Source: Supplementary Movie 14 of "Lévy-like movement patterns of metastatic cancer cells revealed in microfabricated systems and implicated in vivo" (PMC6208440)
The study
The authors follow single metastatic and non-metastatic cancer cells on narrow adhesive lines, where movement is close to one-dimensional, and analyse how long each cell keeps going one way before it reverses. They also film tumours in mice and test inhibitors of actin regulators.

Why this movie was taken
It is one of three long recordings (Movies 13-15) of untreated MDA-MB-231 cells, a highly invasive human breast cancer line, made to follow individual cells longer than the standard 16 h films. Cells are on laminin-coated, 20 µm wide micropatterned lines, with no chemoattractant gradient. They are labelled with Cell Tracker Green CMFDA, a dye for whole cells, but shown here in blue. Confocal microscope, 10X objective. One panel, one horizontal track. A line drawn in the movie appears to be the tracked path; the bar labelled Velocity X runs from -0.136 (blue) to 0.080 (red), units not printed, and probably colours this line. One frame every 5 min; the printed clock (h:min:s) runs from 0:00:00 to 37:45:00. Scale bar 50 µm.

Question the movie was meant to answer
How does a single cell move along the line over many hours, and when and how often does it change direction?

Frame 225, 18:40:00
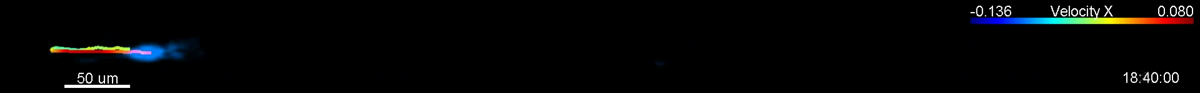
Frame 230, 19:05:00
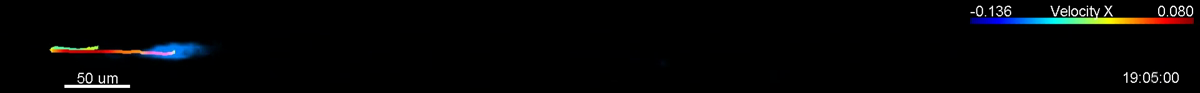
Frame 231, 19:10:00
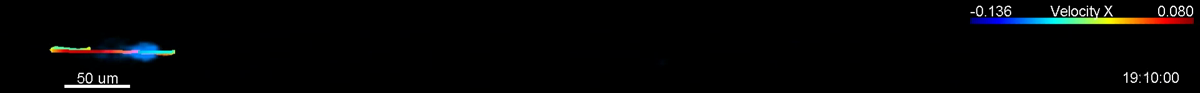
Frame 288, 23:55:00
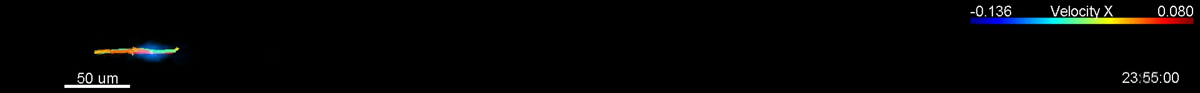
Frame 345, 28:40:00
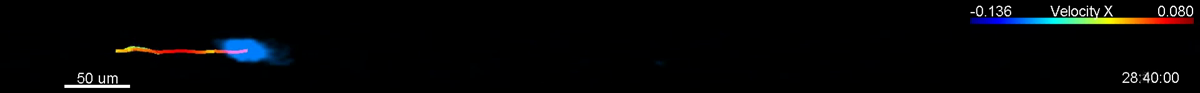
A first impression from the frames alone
The edge-side turning points of the shuttle retreat stepwise in the direction of the later breakout. Seen: the extreme of the path nearest the field edge moves inward with time. Relative to the 18:00 turn it lies roughly 25 µm inward at about 19:55–21:35, about 30 µm inward in the paths shown at 22:35–24:45, and nearly 50 µm inward from the paths shown at 25:50–28:40. The opposite turning points show no such steady retreat. The shuttling is therefore not a stationary oscillation: ground on one side is progressively abandoned before the ten-hour run the other way. Inference: a slow polarity bias may build up hours before the breakout, or something beyond the field (an approaching neighbour, or deposits that become repellent) may be pushing the cell away. Spontaneous drift is also possible with so few turns.

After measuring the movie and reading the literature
Shuttling cell's turns creep inward, then partly return
While shuttling near the picture's edge for almost ten hours, one breast cancer cell turned back farther and farther from that edge for about seven hours, but its last two turns moved partly back, and random shuttling started at such an extreme point would look this orderly about three times in ten.

What could not be tested comes first: the deciding comparison needs the 49 long tracks, and only three are available as movies. No cause was tested.

A single untreated MDA-MB-231 cell travels left, shuttles near the left image border from about 18 h to 27.6 h, then runs right. The first reader saw the border-side turns creep toward the later run.

The pixels largely bear this out. My centroid track puts successive border-side turns at 37, 60, 69, 69, 73, 88, 111, 86 and 89 µm from the border, and the authors' drawn path gives nearly the same. The far-side turns show no trend. Debris on the line does not move, so this is not drift.

'Abandoned' fails. The last 2 of 9 turns came back by about 25 µm, and the leading tip went from 76 µm to 48 and 51 µm, which the reader said would count against the idea.

Is there a bias? Net drift in the shuttle is 5.5 µm/h, not distinguishable from zero (t = 0.41), whereas the same test finds the breakout at once (92 µm/h, t = 8.9). Random alternation of this cell's own runs yields as strong a trend in 8-9% of trials. The episode begins at the farthest point of the whole track, which forces later turns inward; with that kind of start the chance is about 28%. The test has low power.

Some results go against my reading. Runs shorten during the shuttle (p = 0.026), and a one-sided trend with a flat far side is rare in the null (at most 1.3%), although both were picked after looking. Up-runs are longer in 6 of 8 cycles (p = 0.29). Among six shorter shuttles, in this movie and Movies 13 and 15, three creep in the direction of the later run, one is flat and two creep the other way. With two to four turns each, this is neither repeat nor refutation.

No other labelled cell is seen at the border in frames 191-350; the two bright border frames are this cell's own protrusion. The cropped field cannot settle what lies beyond.

The paper appears to plot this trajectory in Supplementary Fig. 2 and describes clusters of small steps between long ones, without analysing turn positions. Run-and-rest motion on lanes (PMC4886529) is the nearest known result; footprint-guided turns on lines move apart instead (PMC8257581).

Judgement (inference): real positions, correctly read, most likely an ordinary random cluster whose start was chosen at an extreme.

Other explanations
Slow polarity bias before the breakout (about 12%): FOR, low-side tau 0.78; up-runs longer in 6 of 8 cycles; 3 of 6 short episodes in the same sense. AGAINST, the last 2 turns go back edgeward, high turns do not advance, net drift is not distinguishable from zero, 6 of 8 is p = 0.29, and 2 of 6 episodes are opposite. No polarity marker was imaged. Reversals becoming more frequent, a shrinking shuttle (about 10%): FOR, up-runs fall from 97 to about 36 µm, p = 0.026. AGAINST, the down-run at 310-320 is 60 µm; one cell, post hoc; no direction implied. Neighbour, strip end or repellent deposit beyond the edge (about 5%): FOR, the first tip came to about 5 µm from the border. AGAINST, in all 160 frames from 191 to 350 the outer 8 px exceed grey 6 only at frames 215 and 218 (52 and 34), and there the signal is this cell's own protrusion; the tip later re-entered the ground. An unlabelled or cropped-out object cannot be excluded: the uncropped field is not available. Stage drift, dimming or tracker artefact (under 3%): debris fixed, drawn track agrees.

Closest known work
Nearest: PMC4886529 (opened): MDA-MB-436 on ring lanes alternate runs (13.6 h) with diffusive rest states (6.5 h, velocity around zero); a wandering phase then a run fits this. Differs: another line, no turn-position trend in the passages read. PMC8257581 (opened): MDCK, Caco2 and RPE1 on lines oscillate; MDCK cells turn at the edge of their own footprint, with turns slowly moving apart. Differs: here the edge-side turns move inward over visited ground. PMC6208440 (opened): same trajectory plotted, turns not analysed. PMC7153896 (abstract only): turns set by lane ends. Left as new: only a one-sided, incomplete inward creep in one cell.

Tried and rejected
Naive Kendall p = 0.002: rejected, turn positions are cumulative sums. Sign-flip of trough increments: p = 0.125, or 0.23 without the first. Separate shuffle of up- and down-runs, P = 0.024: goes against my reading, but it fixes the net displacement and so tests smoothness, not bias. Low side trending with flat high side, at most 1.3%: also against my reading, post hoc. My first report said 'no repeat in 2 movies' and border grey at most 3 in sampled frames; the full counts show 3 of 6 episodes in the same sense and two brighter border frames, which are the cell's own protrusion. Searches on memory, drift or bias before runs returned no report of inward-creeping turns.

